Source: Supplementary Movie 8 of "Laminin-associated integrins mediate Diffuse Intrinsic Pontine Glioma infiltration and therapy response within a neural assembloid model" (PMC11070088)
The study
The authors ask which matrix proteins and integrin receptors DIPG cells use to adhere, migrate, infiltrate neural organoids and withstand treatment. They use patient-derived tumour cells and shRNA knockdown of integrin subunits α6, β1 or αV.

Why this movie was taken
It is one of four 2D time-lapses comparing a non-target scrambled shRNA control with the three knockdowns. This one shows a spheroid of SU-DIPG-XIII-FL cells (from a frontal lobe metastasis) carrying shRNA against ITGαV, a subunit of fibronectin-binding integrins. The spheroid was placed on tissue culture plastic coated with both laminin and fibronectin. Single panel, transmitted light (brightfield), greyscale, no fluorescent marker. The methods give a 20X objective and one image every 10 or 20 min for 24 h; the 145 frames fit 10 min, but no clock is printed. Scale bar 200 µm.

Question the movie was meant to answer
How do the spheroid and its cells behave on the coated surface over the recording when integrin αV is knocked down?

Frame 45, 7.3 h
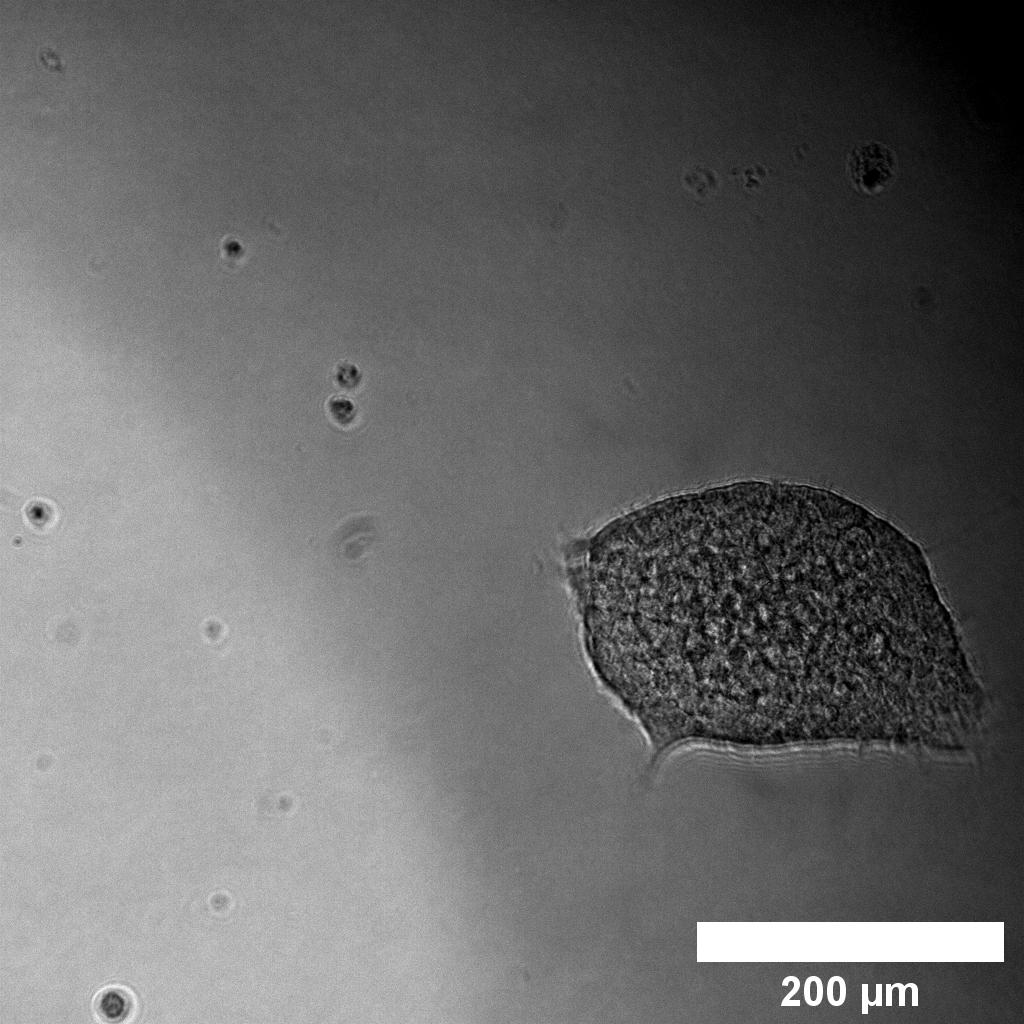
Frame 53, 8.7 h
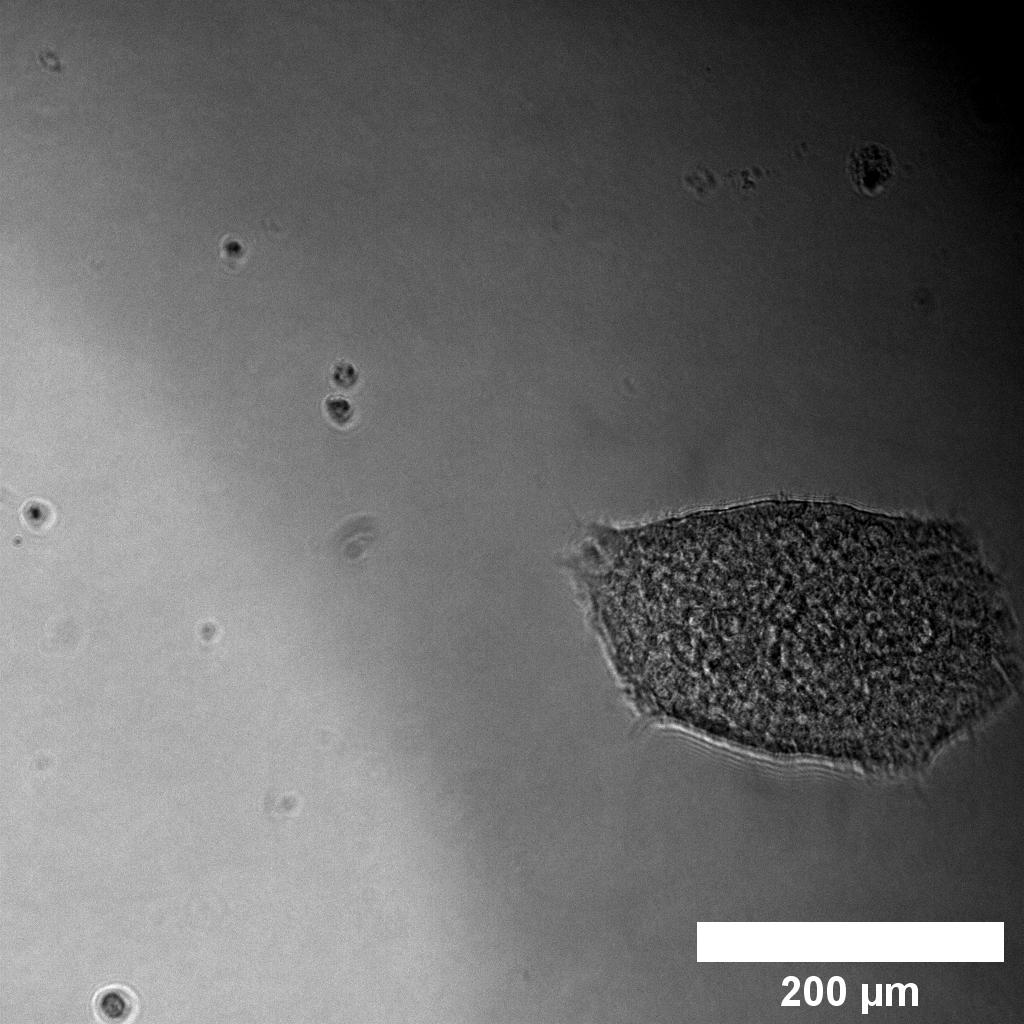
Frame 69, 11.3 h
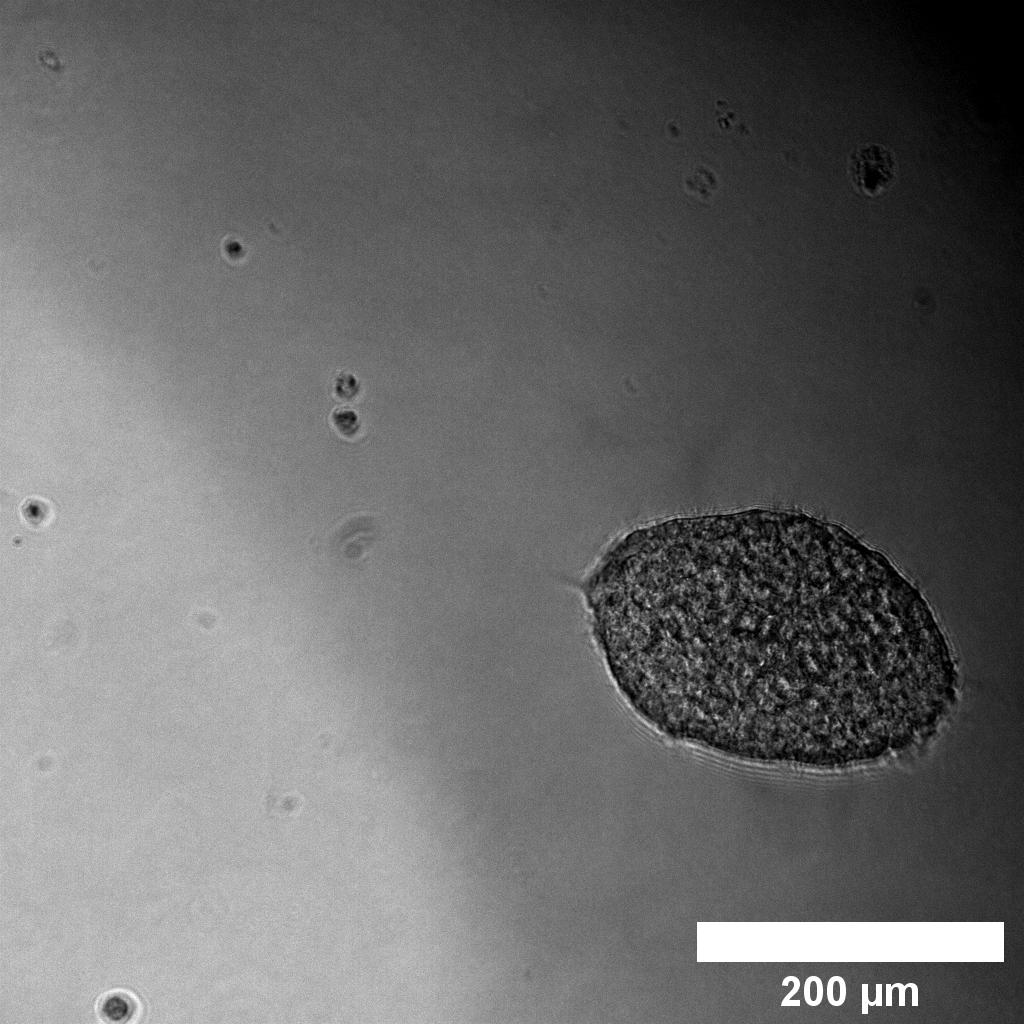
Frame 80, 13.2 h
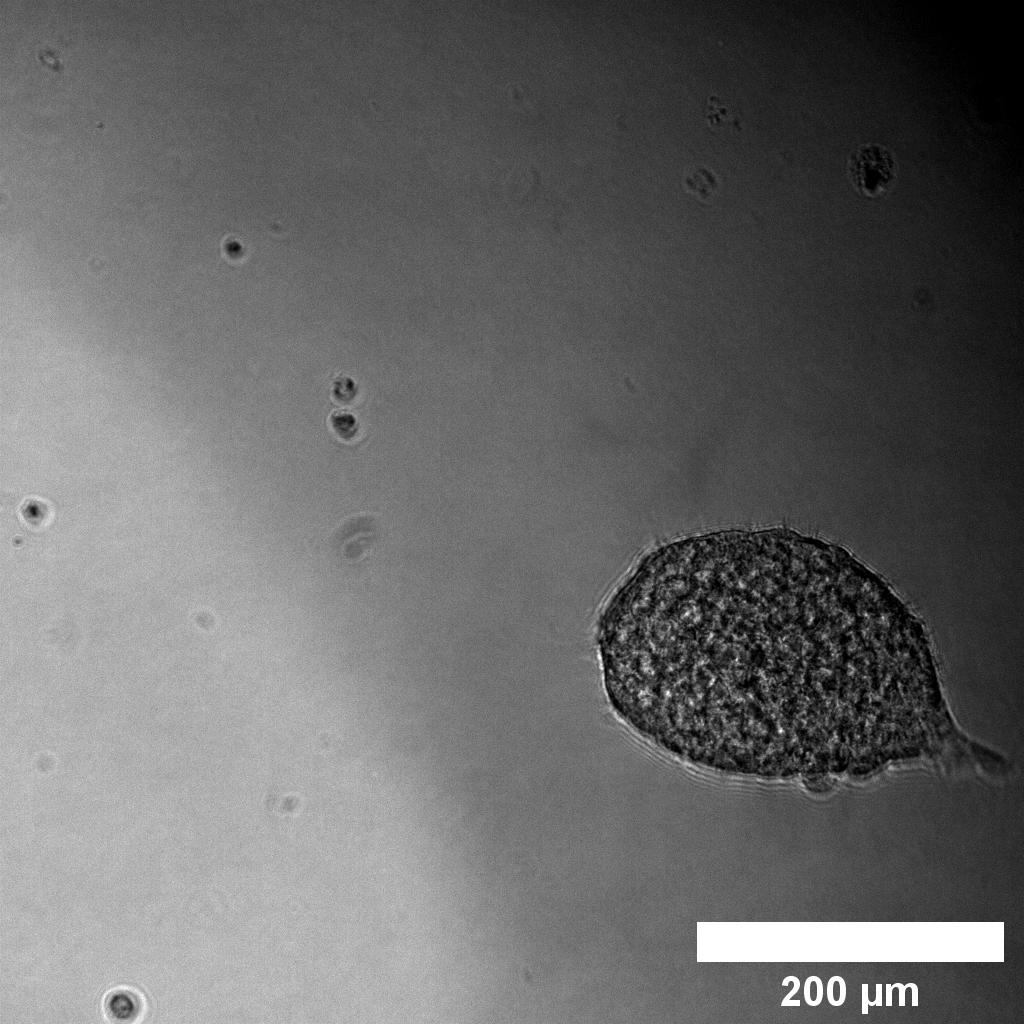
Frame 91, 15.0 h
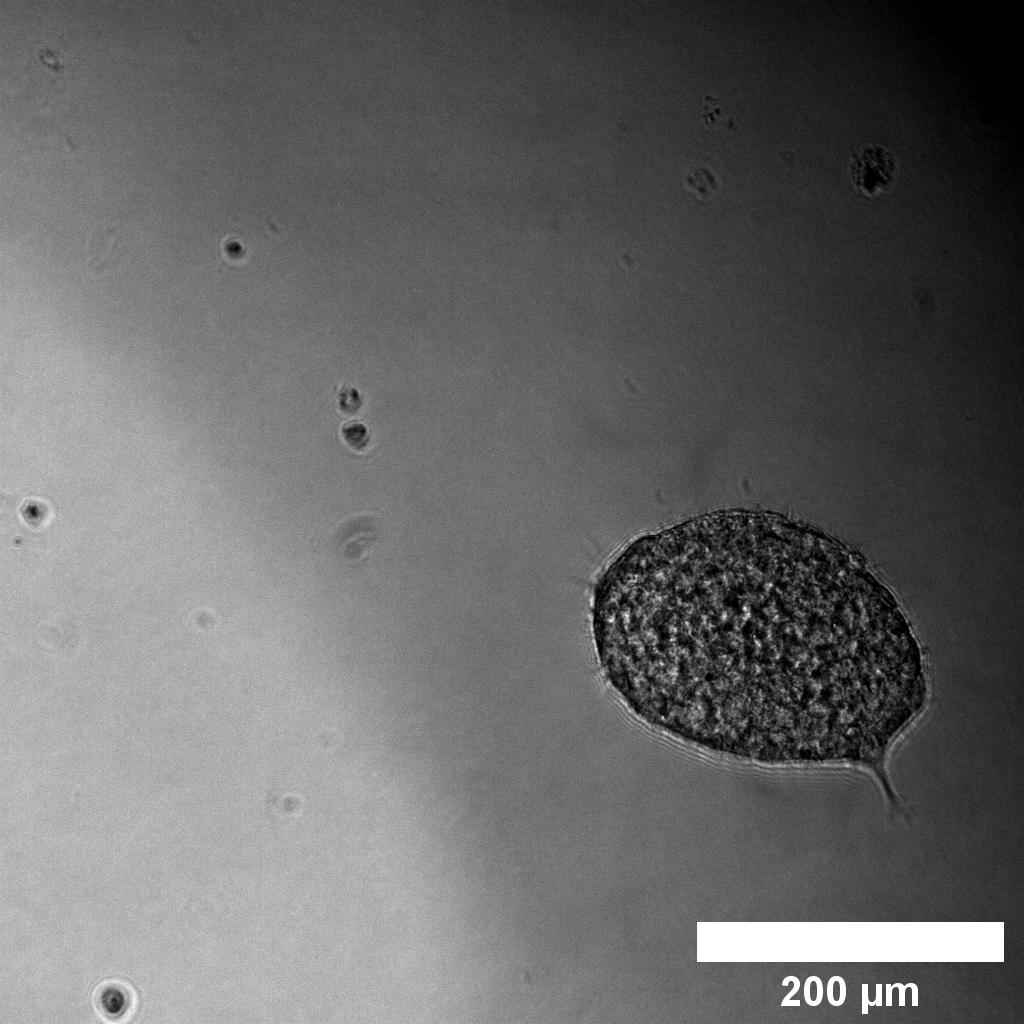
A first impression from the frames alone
The spheroid seems to grip the same spot on the surface again about eight hours after leaving it. Frames: the rear corner held from about 7 to 10 h, then was lost as the body rounded and its rim moved away. At 18.5 to 18.7 h a new dark triangular process reached back from the rim, and its tip lies within roughly 10 µm of the 7.3 to 8.2 h corner. A thin spike stands close to the same place around 23.2 h. An isolated fixed cell barely moves over this interval, so the match is not produced by stage drift. Inference: the earlier contact may have left adhesive material (matrix assembled by the cells, integrin-bearing retraction fibres or membrane footprints), or the coating may be locally stickier there. Migrating cells are known to leave such residues. The notes treated these grips as independent. Chance is the main rival, because the rim stays nearby and only a few events are available.

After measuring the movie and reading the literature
Tumour cluster's apparent second grip on one spot
A brain-tumour cell cluster seemed to take hold of the same spot on the dish again hours after leaving it, but of the two later contacts named only one came within about 12 µm, and it then slid along with the cluster, so a persistent rear side and chance explain it well enough, although a sticky spot is not excluded.

Tests that would settle the cause were not possible: no stain of the vacated spot, no image of the coating, no full-rate control. Of two later contacts the reader named, one lies within about 12 µm of the old corner and one does not (22 µm). The claim is about one spheroid.

The stage is steady to about 0.7 µm. A rear spike held one spot from 7.0 to 9.3 h, staying within about 5 µm while the body moved on. The process born at 18.3 h first put its tip 9-12 µm from that spot. So the proximity is real.

The rest is looser. The corner was 37 µm away at 6.7 h. Spikes again pointed at the spot near 11.3 h and faintly around 15.3-16.3 h, so there was no clean eight-hour absence. The new process did not hold: over 80 min its tip moved 13 µm left and 5 µm up, matching the body's 12 and 6 µm. A grip should stay, as the first did.

Why was the tip close? The body had come back, its rim about 8 µm from the spot at frame 113 and over it soon after. The process grew from the same side as before, 195° against 196°; given that side, 6-16% of rim positions are as close, without allowing for other places where a match could have been noticed. One caution: the process was already 18 µm out at frame 112, so it may have drawn the body back.

Measurements against me: with random angle only 2-3% are as close. Whole-movie reuse was 19 of 56 against 17.5% expected (p=0.002), and about 10 of 26 for processes of at least 11 µm. Preserving angles raises the expectation to 22%; p is then 0.035, 0.125, 0.045 and 0.17 at four gaps. The excess persists in sign, and this null may overcorrect. At 30-min sampling the excess vanishes in this movie (0 of 11) and the scrambled control shows none (about 7 of 67, 17% expected), but that sampling is too coarse to contrast them. The α6 and β1 knockdowns lack processes to test.

Residue cannot be judged: brightfield averaging fails to detect known faint marks.

The paper text reports only reduced migration; Fig. S8 panels were not viewable. Footprint memory is established for single MDCK cells; nothing new is shown here. I infer polarity plus chance (about 80%); a weak footprint or sticky patch is not excluded.

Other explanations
1. Deposited adhesive residue or footprint (about 10%). For: known in other cells (PMC8257581); spheroids of these cultures are stained for laminin (Supplementary Fig. 1 caption); excess reuse above. Against: the spot lay beneath the projected spheroid for most of 0-6 h, so a general footprint would not single it out; the tip slid off within about an hour. The decisive test, staining the vacated spot, was not and cannot be done here. The brightfield residue search was uninformative: site texture 10.0, 45 controls 8.2-13.5, but known faint marks gave 8.0-10.4.
2. Locally stickier coating (about 7%). For: it would also hold the first spike for 2.3 h. Against: second tip is 9-12 µm off and does not stay. The coating is not imaged, so untested.
3. A continuing retraction fibre re-used as a guide (about 3%). For: faint spikes near the spot around 11.3 and 15.3-16.3 h. Against: no continuous fibre is visible between them or at frames 105-110.
4. Stage drift or repeated frames: excluded.

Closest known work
Nearest: PMC8257581 (opened at matching passages): single MDCK cells deposit long-lived fibronectin and laminin footprints that attract them back into visited ground. Same: return to visited substrate. Differs: single epithelial cells on patterns, shown with conditioned substrates and staining; here one tumour spheroid, 1 of 2 named contacts, no residue shown. What is left as new: nothing demonstrated.
PMC7614879 (opened at matching passages): retraction fibres guide daughter cells to respread into the mother's footprint. Differs: mitosis, persistent fibres.
PMC13606977 (search listing only): glioblastoma protrusions on fibronectin and laminin; not opened.
PMC10397319 and PMC9786993 (listing only): migrasomes and retraction fibres; not opened.

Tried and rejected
First two segmentations: masks swallowed background, then a run returned no output; a normalised-variance mask replaced them. It still admits halo bumps as short processes, so length limits were varied and key tips were hand-read. The uniform-angle null suggested reuse (p=0.002) but ignores polarity and lets broken tracks count as reuse; an angle-preserving null was added, which may overcorrect. Full-rate control run gave no output and was redone at 30-min sampling. Fibronectin test unfinished. Residue search failed its own positive control, so it is not used as evidence.

